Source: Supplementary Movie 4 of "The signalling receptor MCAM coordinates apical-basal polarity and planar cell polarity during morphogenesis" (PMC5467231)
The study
The authors study MCAM in cultured human cells, zebrafish and Xenopus. In zebrafish they use morpholinos (MO) delivered to the dorsal forerunner cells, which form Kupffer's vesicle (KV), a transient, fluid-filled, ciliated organ involved in left-right patterning, and examine KV structure and function.

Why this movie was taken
It is the control for a comparison with mcam knockdown embryos. The embryo received control MO (the listed mcam control is a 5-mismatch MO). At the 6 to 8 somite stage, embryos were dechorionated and mounted in 1% low-melt agarose, and fluorescent beads (0.5–2 µm) were injected into the KV as tracers of its fluid. Imaging used a 40x lens. It is a single greyscale panel that looks like transmitted light, with no separate fluorescence channel, clock or scale bar visible. The file has 400 frames; frame interval, pixel size and embryo orientation are not stated.

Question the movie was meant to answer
Do the beads inside the KV of a control embryo move, and if so, in what pattern?

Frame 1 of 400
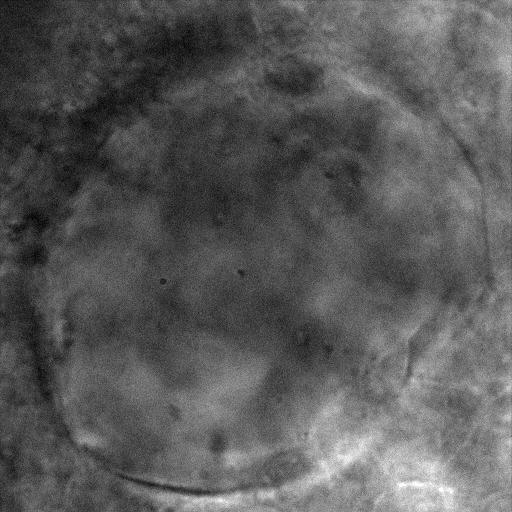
Kupffer's vesicle is a closed sac of fluid at the tail end of the notochord, built by dorsal forerunner cells that gather into an epithelium and open a lumen between them. In other zebrafish work, fluid influx through the Cftr channel inflates that lumen (PMC5542556), and each lining cell extends a cilium into it, most of them motile. The cilia are packed more densely on the anterior-dorsal side and tilted, so their rotary beating adds up to a circulating flow, counterclockwise when viewed dorsally (PMC4980428). That flow biases Nodal signalling to the left side of the embryo (PMC5542556). The injected beads have no motility of their own, so their paths will report whether the cilia of this control embryo drive directed flow or leave the beads to Brownian jitter.

Here the vesicle is already inflated: a single large, rounded lumen is bounded by a thin, mostly smooth epithelial edge, as expected if fluid pressure holds it open. On one side the edge is angular and indented, probably where lining cells bulge inward or the wall leaves the focal plane. Small dark specks and fainter, blurred spots lie within the lumen. Some are probably beads, but a single frame cannot tell a bead from debris, a wall feature or dirt on the optics. The cilia are not resolved, and one frame cannot show flow.

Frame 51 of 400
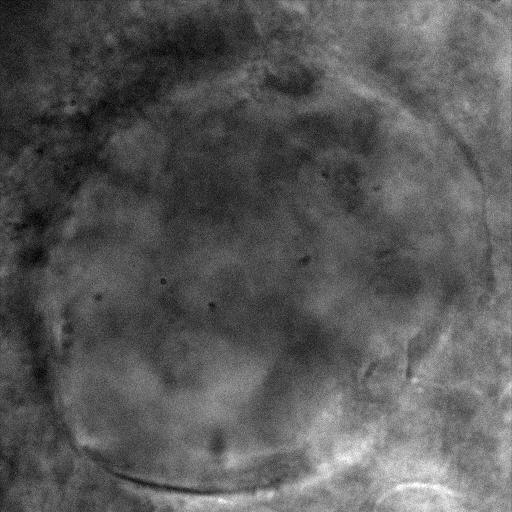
Fluid inside the vesicle is circulating and carrying the beads with it, the first sign in this movie that the lining cells' cilia are working. Followed from frame to frame, beads on different sides move in different directions. A clump runs along the smooth wall, crossing about a fifth of the lumen in eight frames, then passes the indented wall and by the end is turning back inward. A single bead rises through the middle and curls over at the top, while another descends the side opposite the indented wall. Nearer the smooth wall, further beads turn in a tighter loop. All of these fit counterclockwise rotation in this view. Brownian jitter would not give long smooth paths with a shared sense, and embryo drift would not send beads opposite ways. Unresolved beating cilia are the likely motor. Beads also fade in and out, probably by crossing the focal plane, so none is followed through a full circuit of the lumen.

The smooth wall barely shifts, but a second fold line sharpens on the indented wall around frame 35, where lining cells may be moving or the focal plane may be drifting slightly. The sharper of the two original specks never moves, so it is not a flow tracer and may be dirt on the optics.

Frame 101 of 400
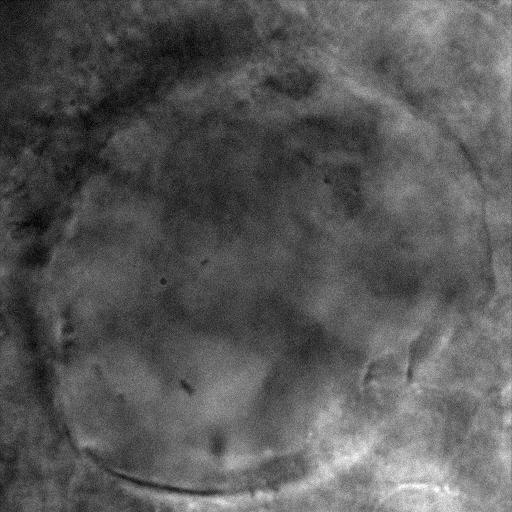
The cilia-driven vortex keeps turning counterclockwise in this view, and its slow centre begins to show. A bead descends the side opposite the indented wall, rounds the corner and continues along the smooth wall, covering roughly a quarter turn. Across the lumen, a clump that came round past the indented wall earlier moves the opposite way, inward and up along the far side. Nearer the first side, a bead drifts down, slows and curls back up with others close by, sweeping about half a turn within a small radius. This puts the slow centre off to that side, not in the middle of the lumen. The unresolved cilia remain the likely motor, since their combined tilted strokes can sustain such a vortex.

Opposed motion on the two sides argues against embryo drift. The fixed speck near this slow centre stays exactly in place and may be dirt on the optics, so it is weak evidence either way. Another speck on the far side does not travel but wobbles from frame to frame, as expected of a particle tethered near the lining and shaken by moving fluid or a cilium, though that is a guess. Counterclockwise matches the usual dorsal-view flow, but the embryo's orientation is unstated, so anatomical handedness remains open.

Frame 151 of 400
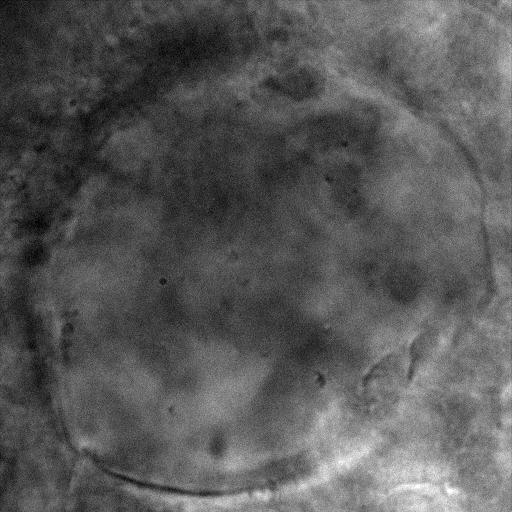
The vesicle's lining cells keep driving fluid in the same direction, so the circulation now looks sustained. A pair of beads that seem stuck together moves from the side of the lumen toward its middle, parallel to the nearby smooth wall, and single beads follow from behind, nearer that wall. From about frame 137 another clump runs along this stretch much faster. It crosses nearly a quarter of the lumen in seven frames, about a twelfth of it in one single step between frames 143 and 144, then slows and bends toward the indented wall. Both moves fit counterclockwise rotation in this view, although no bead is followed through a full circuit here.

Beads elsewhere take ordinary steps at that moment, so the sudden step is local and not a lost frame. The clump may have passed close to a beating cilium or into a faster layer, but the cilia are unresolved and this is a guess. The clump's tilt changes as it travels, as expected if shear turns it. Without continual forcing, viscosity would stop flow at this scale almost at once. The smooth wall hardly changes and the fold line on the indented wall only lengthens slightly, so wall contraction is an unlikely cause. The blurred spot by the smooth wall stays in place as the clump passes it, making it a wall feature, a trapped bead or dirt on the optics.

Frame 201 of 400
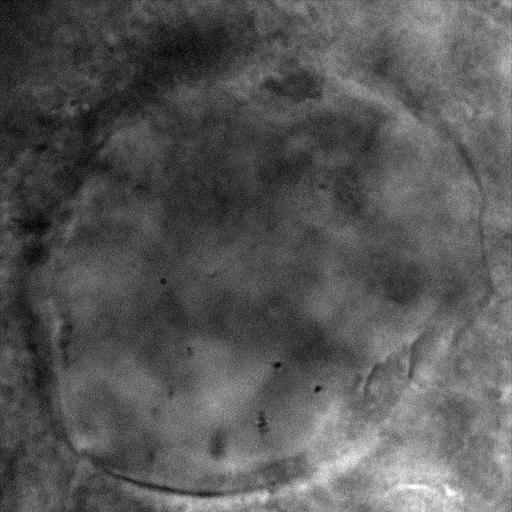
The cilia-driven flow persists, and the beads now outline more of its circuit. The clump seen in the previous note carries on toward the indented wall, moving up alongside it before leaving view. Meanwhile, bead after bead rises through the middle of the lumen, away from the smooth wall, covering about a tenth of the lumen or more in eight frames, and several bend over at the top toward the side opposite the indented wall. New beads then appear near the lower corner on that side and follow the smooth wall before crossing obliquely toward the indented side, where one probable match covers nearly a fifth of the lumen in about nine frames. All these limbs fit counterclockwise rotation in this view. Beads reach the same stretch in successive groups, as expected of a recirculating vortex, but whether any is the earlier clump returning cannot be told.

Between passages the smooth-wall region almost empties. Flow probably lifts beads out of the focal plane there, so the circulation need not be flat. Beads pass close by the blurred spot at the smooth wall without shifting it. The speck across the lumen keeps its place but wobbles, which suggests it is tethered near the lining.

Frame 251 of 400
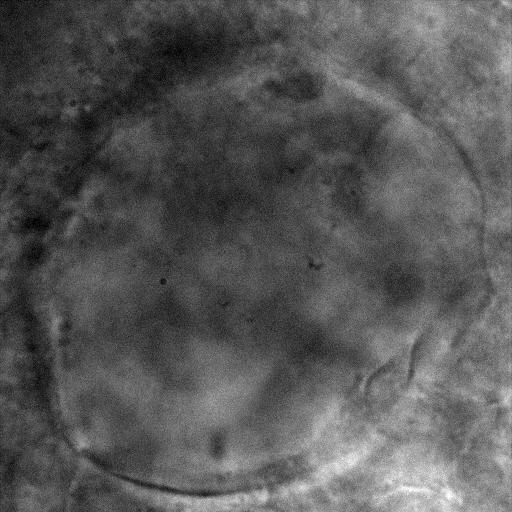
Ciliary forcing continues, and one clump now shows how unevenly it acts. From the smooth wall this clump heads into the lumen, crossing about a seventh of it in nine frames, then only about a twentieth in the next nine, and nearly stalls between the middle and the indented wall. Around frames 232 to 234 it is abruptly swept toward the indented side, blurring as it covers about an eighth of the lumen in two frames, and then turns back inward across the lumen. The clump drifting inward from just inside that wall late in the interval is probably this same one. Another bead reaches the indented side and bends away in the same manner. These turns fit counterclockwise rotation in this view and give the return limb, while beads on the opposite side descend.

The stall lies well away from the slow centre of the vortex, so it does not mark a quiet core. The clump may have been moving mostly in depth, or passing between faster and slower layers until flow near the lining caught it. Neighbouring beads follow different curves, so the flow is sheared rather than a rigid rotation. The smooth-wall side has almost emptied again. The fold lines on the indented wall are now more numerous than at the start of the movie, while the far speck still only wobbles in place.

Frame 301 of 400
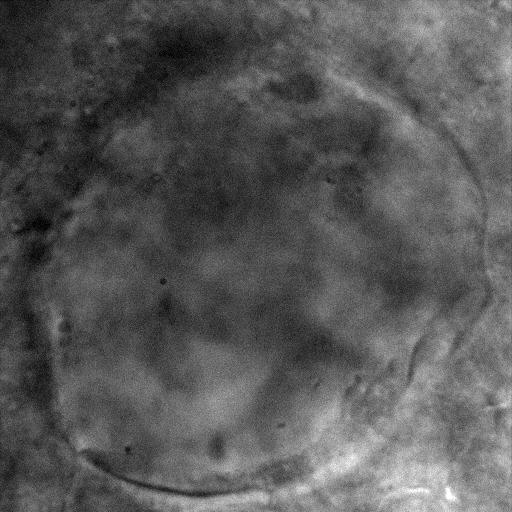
The cilia-driven circulation is now well sampled on the side opposite the indented wall: beads descend it and round the corner onto the smooth wall. The clump just inside the indented wall does not linger; it crosses obliquely upward, covering about an eighth of the lumen in each eight or nine frames. Opposed motion on the two sides again fits a counterclockwise vortex in this view, and the combined segments sketch most of a circuit, though no single bead completes one of the whole lumen.

Speed varies with place. Two beads in turn come down between the side wall and the middle, decelerate, and curl around close to the fixed speck, each sweeping about half a turn within a small radius. This places a slow vortex centre toward the side opposite the indented wall, at least at their depth. Yet a clump close to the side wall also slows as it reaches the dark projections there, so speed does not simply rise toward the lining. Drag near the wall, brief contact or motion in depth could slow it. The smooth wall holds steady, but the fold lines of the indented wall break into smaller pieces, through slow movement of the lining cells or of the focal plane. Neither is fast enough to drive the beads, which leaves unresolved cilia as the likely motor.

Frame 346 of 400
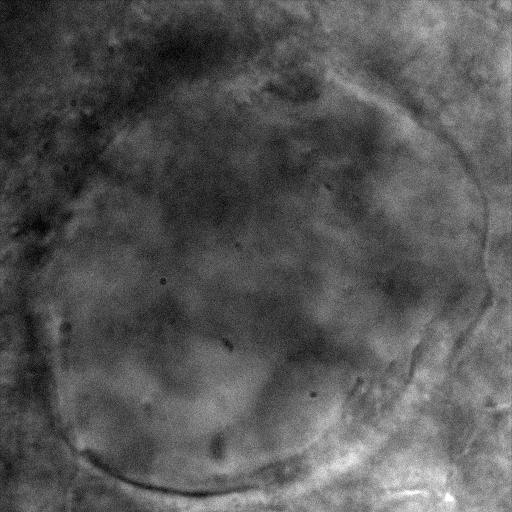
The cilia-driven vortex keeps turning the same way in this view. On the side opposite the indented wall, an elongated clump descends steadily by about a twentieth of the lumen every seven or eight frames. Other beads leave the smooth wall toward the indented side. One dark bead heads that way, then turns back inward past the middle, a tight counterclockwise curve. Nearer the smooth wall, another clump swings from the bottom of a small loop up its far side, changing tilt as it goes, which is consistent with shear.

Beads along the smooth wall are the fastest. From about frame 334, one can be followed from near the corner across about a third of the lumen within eight frames. Its largest step, close to a tenth of the lumen between frames 341 and 342, comes just past the blurred spot, where it appears as a streak; it then slows beside the indented wall. A clump made a similar leap at this same stretch near frame 143. Forcing therefore seems uneven around the lining, with a local fast zone here. In modelling of this organ, clustering cilia in one region makes the nearby flow faster (PMC4980428), but here cilia, orientation and depth are unknown, so that explanation is a guess. The smooth wall holds its shape.

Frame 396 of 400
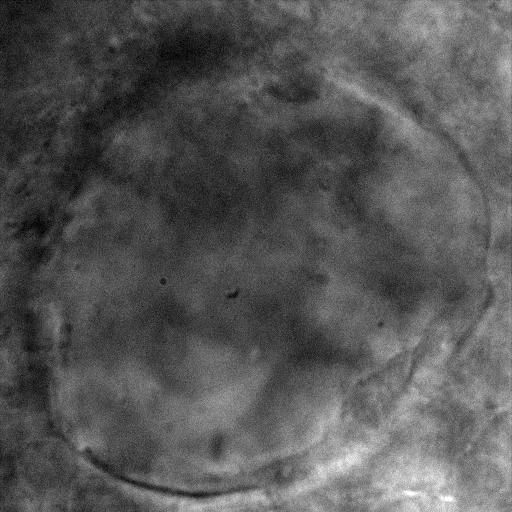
The lining cells' cilia, still the probable motor, keep the circulation running in the same direction to the end of the sequence. A clump between the middle and the smooth wall completes most of a tight loop: it moves across the top, turns down on the side away from the indented wall by about frame 360 and fades. A clump then comes into focus at the bottom of the same loop near frame 370 and rises again, turning as it goes. If they are the same clump, it has made one full counterclockwise revolution in about 35 frames. A single bead meanwhile rounds from the smooth wall up beside the indented wall, and another rises through the middle, then bends away from the indented wall. All fit a counterclockwise vortex in this view.

The loop's centre lies closer to the smooth wall than the slow spot near the fixed speck that other beads circled earlier. The vortex axis may be tilted, so that its centre shifts with depth, or it may wander. The rising clump speeds up as it leaves the loop, from about a fifteenth to a tenth of the lumen per eight frames, roughly matching the wall bead.

This control embryo therefore shows sustained, directed flow, not Brownian jitter. Its anatomical handedness and actual speed remain unknown, and the movie alone cannot show its effect on left-right patterning.

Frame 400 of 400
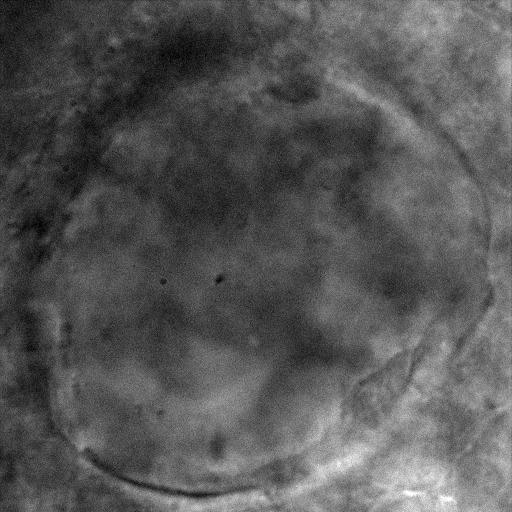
The cilia-driven vortex is still turning, in the same sense, when the sequence ends. The clump nearest the fixed speck keeps rising and drifting toward that speck's side, crossing about a twentieth of the lumen in four frames, close to its earlier pace. It changes tilt as it goes, which shear or tumbling could explain. Two faint specks, probably beads slightly out of focus, appear near the corner between the side wall and the smooth wall and move the opposite way, down toward the smooth wall, at a roughly similar speed. Simultaneous motion in opposite directions, past a vesicle wall that holds still, excludes drift as the cause.

If these tracers lie at similar depths, a counterclockwise flow in this view must have its slow centre between them, which agrees with its position away from the indented wall. The bead beside that wall drops out of focus, so its next turn is unseen. The interval is too short to show more about the cilia themselves.

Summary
Kupffer's vesicle is a fluid-filled sac whose lining cells, in other zebrafish work, carry tilted motile cilia that drive a circulating flow (PMC4980428) and bias Nodal signalling to the left (PMC5542556). In this control embryo the lumen is already inflated at frame 1 and stays so. Beads circulate counterclockwise in this view from the first 50 frames: a clump runs along the smooth wall, past the indented wall and back inward, while other beads rise through the middle and descend the opposite side. The same sense persists to frame 400. About 94% of tracked path segments turn counterclockwise around the best-fitting centre, which lies toward the side opposite the indented wall. Speed varies with place, being greatest along part of the smooth wall and low near that centre, and beads leave and re-enter focus, so the flow is sheared and probably three-dimensional. Cilia are unresolved but remain the likely motor. The sharp central speck stays fixed while the walls slowly shift by about 1% of the lumen, so it is probably dirt on the optics and not a stuck bead. Real times are unknown.

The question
Yes, the beads move, and they are carried in a directed, sustained circulation rather than jittering. The movie answers both parts clearly. Bead paths are long, smooth and opposed on the two sides, which neither Brownian motion nor embryo drift would give. The pattern is one main counterclockwise vortex in this view. Beads near its centre are followed through half a turn or more, and one clump probably completes a tight loop in about 35 frames (336 to 370). Farther out, typical rates imply roughly 140 frames per turn, but no bead is followed around the whole lumen without a gap. Anatomical handedness and speed cannot be given without orientation, scale and frame interval. One control embryo also shows nothing about what knockdown does.

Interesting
First, beads leap locally. Just past the blurred spot at the smooth wall, single steps reach about a tenth of the lumen between consecutive frames (143 to 144 and 341 to 342), and a stalled clump is swept aside near the indented wall (232 to 234), while other beads step normally. Beads may be passing close to beating cilia or entering faster layers. The leaps themselves are fairly certain, their cause is not. Faster imaging with labelled cilia would test it.

Second, the vortex centre is off-centre and not single: some beads circle a point near the fixed speck (53 to 107 and 258 to 307), others a point closer to the smooth wall (frames 4 to 55 and 336 to 370). The axis may be tilted or may wander. My confidence is moderate. Three-dimensional bead tracking, followed by staining of cilia in the same vesicle, would separate these.

Third, the folds of the indented wall change: one is distinct at frame 1, a second sharpens by about frame 35, they break up by frame 301, and a longer oblique edge appears by frame 400, although the smooth wall hardly alters. On the far side, two wobbling specks and the nearby texture creep by about 3% of the lumen. Lining cells may be reshaping, or the focus may be drifting. The change is fairly certain, its cause is not. Membrane-labelled z-stacks over time would separate them.

